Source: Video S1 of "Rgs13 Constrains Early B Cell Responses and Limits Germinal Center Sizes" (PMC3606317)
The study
The authors replaced the Rgs13 coding region with GFP in mice, so that GFP reports activity of the Rgs13 gene while RGS13 protein is lost. They use these mice to ask where and when B cells switch the gene on during an immune response, and what its loss does.

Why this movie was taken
It is the day 1 part of an intravital two-photon time series of the inguinal lymph node in living, anaesthetised knock-in mice after intraperitoneal sheep red blood cell (sRBC) immunization. Green: the mouse's own GFP-expressing cells. Red: CMTMR-labelled wild-type B cells, transferred the day before imaging to outline the B cell follicle. Blue: second harmonic signal from capsule collagen. Yellowish signal is not explained. Eight panels show one field at depths 10 µm apart, shallow (top left) to deep (bottom right). White lines mark the follicle edge, drawn from the red cells. 20× lens; about 30 s per frame, about 30 min; clock h:min:sec. Scale bar 200 µm.

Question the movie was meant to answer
One day after immunization, are GFP-expressing cells present in the lymph node, and if so, where are they relative to the follicle and how do they behave?

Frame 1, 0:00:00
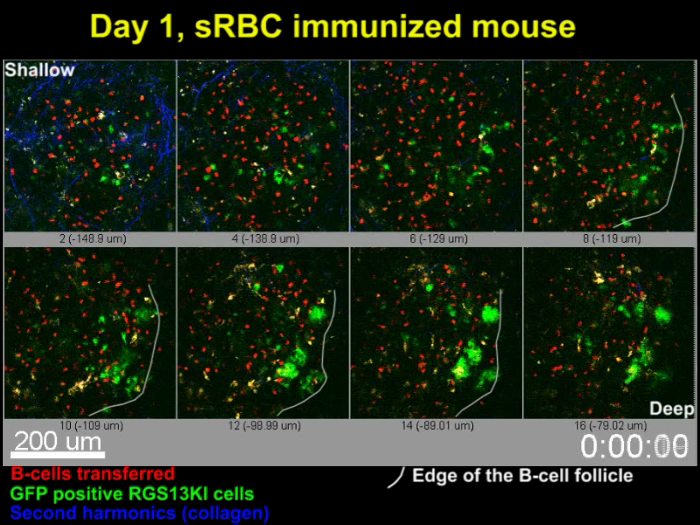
The inguinal node's B cell follicle lies beneath a collagen capsule, whose fibres show in the shallowest planes. Naive B cells are drawn there by CXCL13 acting on CXCR5, and they crawl through the stromal network in search of antigen. Antigen-activated B cells normally move toward the T cell zone for help, and some later found germinal centres. RGS13 speeds the shut-off of G proteins downstream of chemokine receptors, so B cells that switch the gene on should change how they respond to these guidance cues. Here GFP marks those cells, which have lost RGS13 from the targeted allele. The wild-type transferred B cells cannot make GFP and simply map the follicle.

One day after sRBC, Rgs13 is already active in some host cells. Scattered single GFP-positive cells lie among the transferred B cells in the shallow planes. Deeper down, dense groups sit just inside the follicle edge: a rounded one about 40 µm across, a two-lobed one about 95 by 45 µm, and a dimmer one against the boundary. The edge probably faces the T zone or interfollicular region, but neither is labelled. Activated B cells gathering there would fit, yet compact clusters this early could also be germinal centres that predate immunization. GFP alone does not prove B cell identity; the yellowish, irregular cells may be autofluorescent phagocytes. Motility cannot be judged yet.

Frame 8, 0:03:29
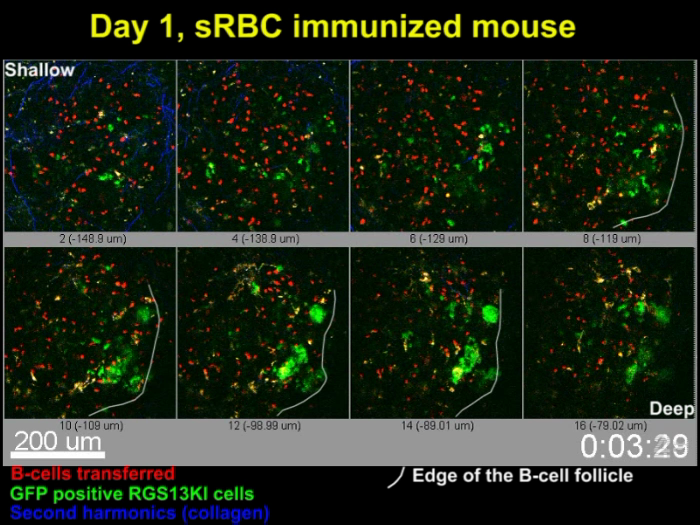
The follicle now shows two behaviours. The transferred B cells keep crawling: in three and a half minutes their pattern has rearranged throughout the follicle. That fits naive B cells in other lymph node studies, which move about 6 µm/min along stromal cells. The GFP-positive clusters inside the edge hold their positions and general outlines, so these groups are neither dispersing nor migrating as units. Their interior is not frozen, however. The two lobes of the elongated group start with a gap between them, and within about two minutes a GFP-positive bridge joins them, before the tissue has shifted noticeably in depth. GFP-positive cells are therefore probably crawling inside a confined area, as germinal centre B cells typically do, although single cells cannot be followed there. The rounded cluster changes much less.

Outside the clusters, some single GFP-positive cells near the edge change shape and arrangement, suggesting local crawling, while one on the boundary itself stays put. The yellowish cells also mostly remain in place, as resident phagocytes would. The deepest clusters dim as capsule collagen fades in the shallowest plane, so slight focal drift is likelier than falling Rgs13 expression.

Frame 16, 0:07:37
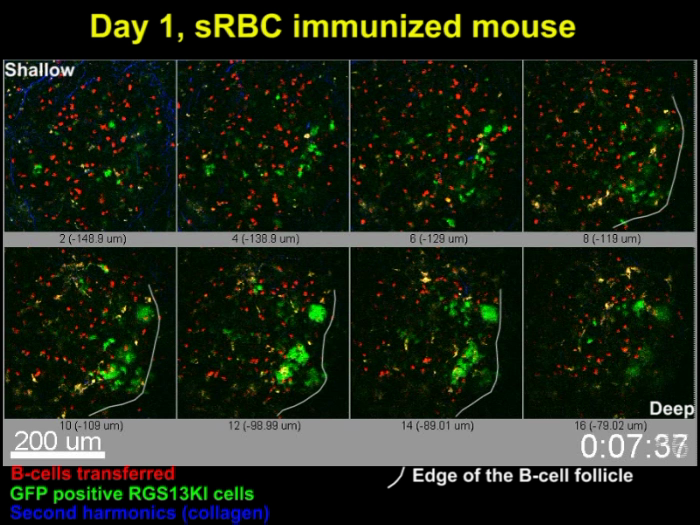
The GFP-positive cells stay grouped just inside the follicle edge while the transferred B cells keep shuffling around them. The rounded deep cluster is still compact, whereas the elongated one has a more uneven outline with darker gaps that change from minute to minute. The tissue has drifted only about 5 µm in depth since the start, so GFP-positive cells rearranging within the group are the likelier cause, although drift may add to it. Transferred B cells rarely appear inside the rounded cluster despite roaming nearby, so it is probably a distinct B cell compartment. It could be a germinal centre, though germinal centres have proved less closed than once thought (PMC5165234). The yellowish patch in the elongated cluster keeps its place and could be a phagocyte clearing dead cells; such macrophages are non-migratory in germinal centres (PMC7614509), but no marker tests that here.

The looser GFP-positive cells near the edge change shape and regroup over minutes, yet show no clear shared direction and no visible traffic into or out of the clusters. Local crawling fits better than directed migration. Further fading of capsule collagen and of the deepest clusters supports continued drift in depth, so changes in brightness should not be read as Rgs13 regulation.

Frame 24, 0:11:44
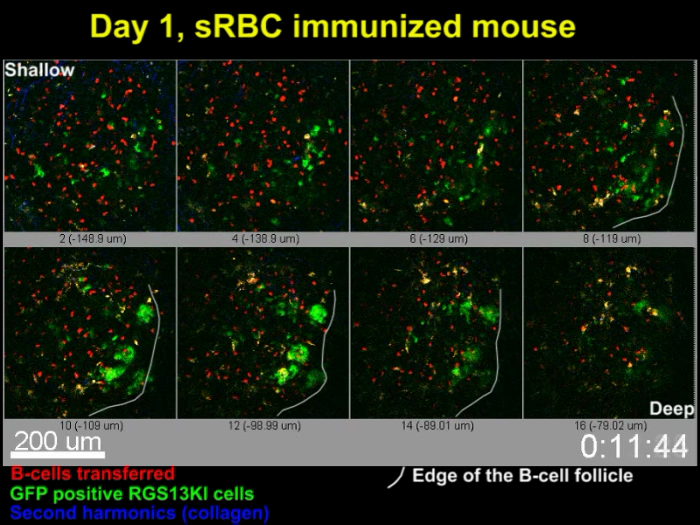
The GFP-positive clusters remain anchored just inside the follicle edge, but the elongated group is reorganising. Its inner lobe opens around a GFP-poor core, so that by now its cells form a nearly closed ring, visible in two planes 10 µm apart, while the neighbouring lobe stays solid. For at least two minutes one or two transferred B cells lie in or against that core. The stack has drifted about 10 µm deeper since the start, as fading capsule collagen and the clusters' gain in the next shallower panel show. Drift alone would not open the same core at two depths within a couple of minutes, so GFP-positive cells have probably moved apart, perhaps around a GFP-negative cell. Naive B cells are evidently not shut out of this group, unlike the rounded cluster.

Nearer the capsule, looser GFP-positive cells draw out into a slender, branched strand over about two minutes, then contract into separate, compact shapes without leaving the area. That fits cells extending and crawling locally, perhaps along stroma or against the stationary yellowish cells, rather than following a strong chemokine gradient. The transferred B cells still rearrange throughout the follicle, so the clusters' stability is not a general loss of motility in the node.

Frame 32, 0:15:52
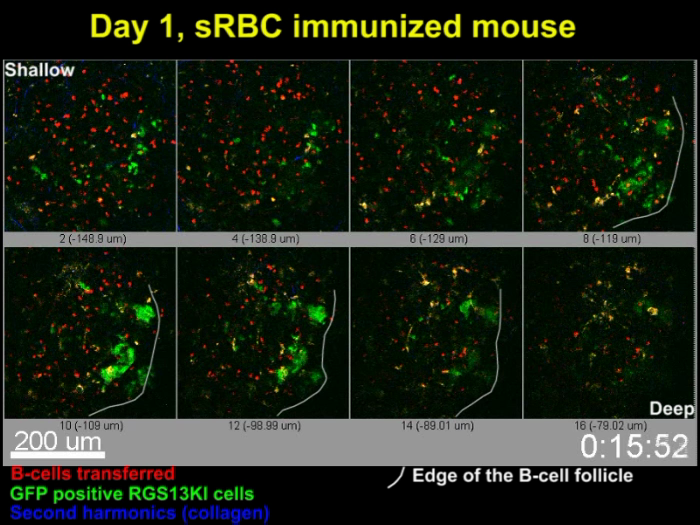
The GFP-positive clusters stay inside the follicle edge while the cells of the larger lower group keep rearranging. Its inner lobe makes a clear ring around a GFP-poor core about 13–19 µm wide, seen at the same spot in planes 10 µm apart. Within about two minutes the ring opens on one side and joins its neighbour in a curved band with a notch. A few transferred B cells lie in the core or its opening, so GFP-positive cells do not exclude naive B cells everywhere. The core could hold a macrophage or GFP-low cells. The stack drifts only 2–3 µm during the opening, and the core is already hollow through at least 10 µm of depth, so GFP-positive cells crawling within the group explain the change better than drift does.

Nearer the capsule, loose GFP-positive cells again stretch into a strand, then re-form as compact cells, while another GFP-positive group in the same plane barely shifts. Selective crawling over tens of micrometres is therefore plausible and whole-tissue sideways movement unlikely, although cells entering from adjacent depths could contribute. One brief shift does not establish directed recruitment into the clusters.

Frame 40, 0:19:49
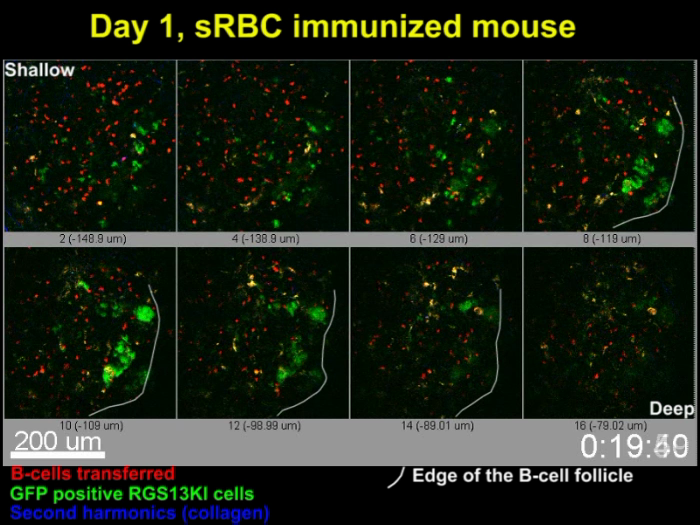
The GFP-positive groups stay just inside the follicle edge, but the core of the larger lower group closes. Its opening is still GFP-poor in two planes until the last minute and a half or so, then narrows to a slit as GFP-positive signal comes into it in both planes, leaving a lumpy band. The tissue drifts only about 2 µm meanwhile, so GFP-positive cells moving into the space are the best explanation. In the shallower plane the band splits into finger-like lobes that change shape between frames 30 seconds apart, again the pace of crawling cells. The continuous band supports lobes of one larger group over two fully separate clusters. Remaining gaps show that GFP-low cells or other tissue lie between GFP-positive cells, but do not identify them. The rounded cluster keeps its form as drift carries it into shallower panels.

Nearer the capsule, loose GFP-positive cells spread from their compact arrangement into scattered, partly elongated cells, with no sustained advance toward the edge. This weakens the case for directed recruitment. Another GFP-positive cell beside yellowish, probably phagocytic cells barely moves. Transferred B cells keep rearranging, so mobile and sedentary populations still share the follicle.

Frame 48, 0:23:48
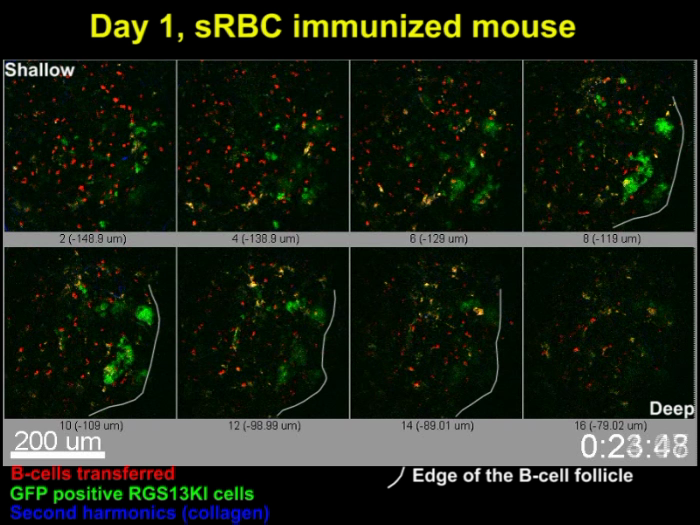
The GFP-positive groups still hold their place just inside the follicle edge, but not their finer shape. In the larger lower group the former core is now occupied by GFP-positive cells in both planes that show it. A different GFP-poor gap, about 24 µm away between the two lobes, is spanned on its outer side by a slender GFP-positive bridge, giving a hooked band. Because the gap sits in a new place and appears in two neighbouring planes, it is better read as cells shifting within the group than as an old gap carried along by drift. The fading of the deepest clusters still fits continued drift. The rounded cluster stays compact, with no visible export of cells.

Toward the inner follicle, a slender strand keeps its place while its signal turns more mixed and yellowish, so it is more like a process of a phagocyte or stromal cell than a contracting GFP-positive cell. The loose cells nearest the capsule thin out without visibly joining a cluster; some may have left the plane. Transferred B cells keep rearranging, so the contrast between roaming naive cells and anchored GFP-positive groups has now lasted nearly 24 minutes.

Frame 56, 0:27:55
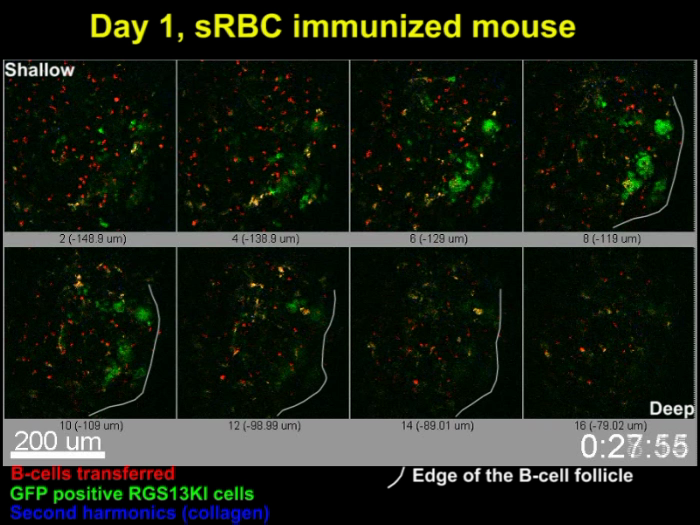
The GFP-positive groups remain anchored just inside the follicle edge, while the larger lower group goes on changing inside. The slender bridge spanning the gap between its lobes is lost within about a minute, early in this interval, leaving two separate rounded lobes. Near the end a narrow GFP-poor pit, about 5 µm wide, appears in the inner lobe. It lies close to the earlier core, but that site had filled with GFP-positive cells for several minutes in between, so this is not a lasting ring carried up by drift. Cells may repeatedly part around something fixed there, perhaps a macrophage process or stroma, but that is a guess. Drift continues, as deeper panels lose the clusters and shallower ones gain them, yet it is too slow to undo a bridge so quickly.

The yellowish strand toward the inner follicle persists in place, as a resident cell's process would. The transferred B cells still reshuffle around the groups, and no GFP-positive cell visibly joins or leaves them. Local confinement with internal crawling fits better than recruitment or dispersal, though 28 minutes cannot show whether immunization formed these clusters.

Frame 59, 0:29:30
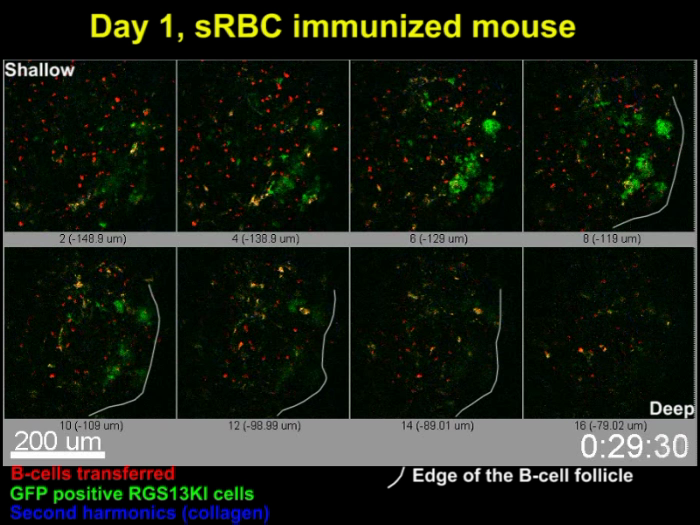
The GFP-positive groups end the recording where they began, just inside the follicle edge. In the larger lower group the narrow GFP-poor pit loses definition in the final minute, leaving a lumpy, lobed mass, and in the plane above the inner lobe's border breaks into small, cell-sized pieces. This is one more minor change in a group whose interior has shifted throughout, and it fits GFP-positive cells crawling while the group as a whole stays put. The lower group also shows more strongly one panel nearer the capsule, as drift continues.

Nearer the capsule, one compact, loose GFP-positive cell fades from its plane, by moving or by drift, while others barely shift. Transferred B cells keep reshuffling around the clusters.

So one day after sRBC, Rgs13-expressing cells are present, mostly grouped at the follicle's margin and confined there while naive B cells roam. That fits activated or germinal centre B cells, but this movie cannot show whether immunization induced them, or whether losing RGS13 alters their motility.

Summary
In an inguinal node follicle one day after sRBC, GFP marks cells with an active Rgs13 gene, while wild-type transferred B cells outline the follicle. From 0:00:00, dense GFP-positive groups sit just inside the follicle edge: a rounded one about 40 µm across, a two-lobed one about 95 by 45 µm, and a dimmer one at the boundary. Looser single cells lie nearer the capsule. Throughout, transferred B cells rearrange as naive B cells do when crawling on stroma. The groups keep their lateral positions within a few micrometres and neither disperse nor visibly exchange cells.

The two-lobed group is not static inside. A GFP-poor core opens in one lobe around 0:11–0:13, is hollow through at least 10 µm of depth, then fills again around 0:19–0:20. A bridge between the lobes forms and is lost. The stack drifts about 30–35 µm deeper over the recording, roughly 1 µm/min, which moves the clusters three panels shallower but is too slow to explain these changes. Summed over all planes, the rounded cluster's GFP signal still falls by almost half, probably from bleaching or worsening optics, so brightness does not report Rgs13 regulation.

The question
The movie answers partly. GFP-positive cells are clearly present from 0:00:00. Most of the signal comes from compact groups inside the follicle's margin, with looser cells elsewhere in the follicle; 0:00:00, 0:07:37 and 0:15:52 show this best. The drawn edge stays fixed while the tissue drifts, so later distances from it are unreliable.

For behaviour, the groups stay anchored while cells within the two-lobed group probably crawl. Loose GFP-positive cells that could be tracked moved a median of about 6 µm in three minutes, similar to transferred B cells (about 7 µm), with no shared direction. Tracking favours slow cells, so these are lower limits. With no unimmunized or Rgs13-intact GFP control, the movie cannot show induction by sRBC or an effect of losing RGS13. The companion day 2 and day 8 movies show compact groups and then one much larger GFP-positive area, but are immunized too.

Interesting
1. Transferred B cells are more than tenfold sparser in the rounded cluster than just around it, throughout. It may be a germinal centre that predates immunization: after subcutaneous immunization, small primary foci of transferred antigen-specific B cells appeared in the inguinal node only at about 72–96 h (PMC6070335), and particles injected intraperitoneally collected in parathymic nodes (PMC8465913). Sparseness is fairly certain; identity is a guess. Test with GL7, Bcl6 and IgD staining and unimmunized knock-in mice.

2. A GFP-poor core opens and closes in the two-lobed group (0:11:44–0:19:49), with transferred B cells in or beside it early on. GFP-positive cells may part around a visiting naive B cell, a macrophage or stroma. That cells rearrange is fairly certain; the cause is unknown. Test by drift-corrected imaging at 2–3 µm depth steps, with sparse labelling of GFP-positive cells and macrophage and stromal reporters.

3. Loose GFP-positive cells lie near yellowish, mostly stationary cells, and a yellowish patch stays inside the two-lobed group throughout. These could be follicular macrophages, which are non-migratory in germinal centres (PMC7614509), or the contacts could simply reflect crowding. Confidence is low. Test with labelled sRBC, a macrophage reporter, and contact durations compared with randomized positions, after confirming that the GFP-positive cells are B cells.

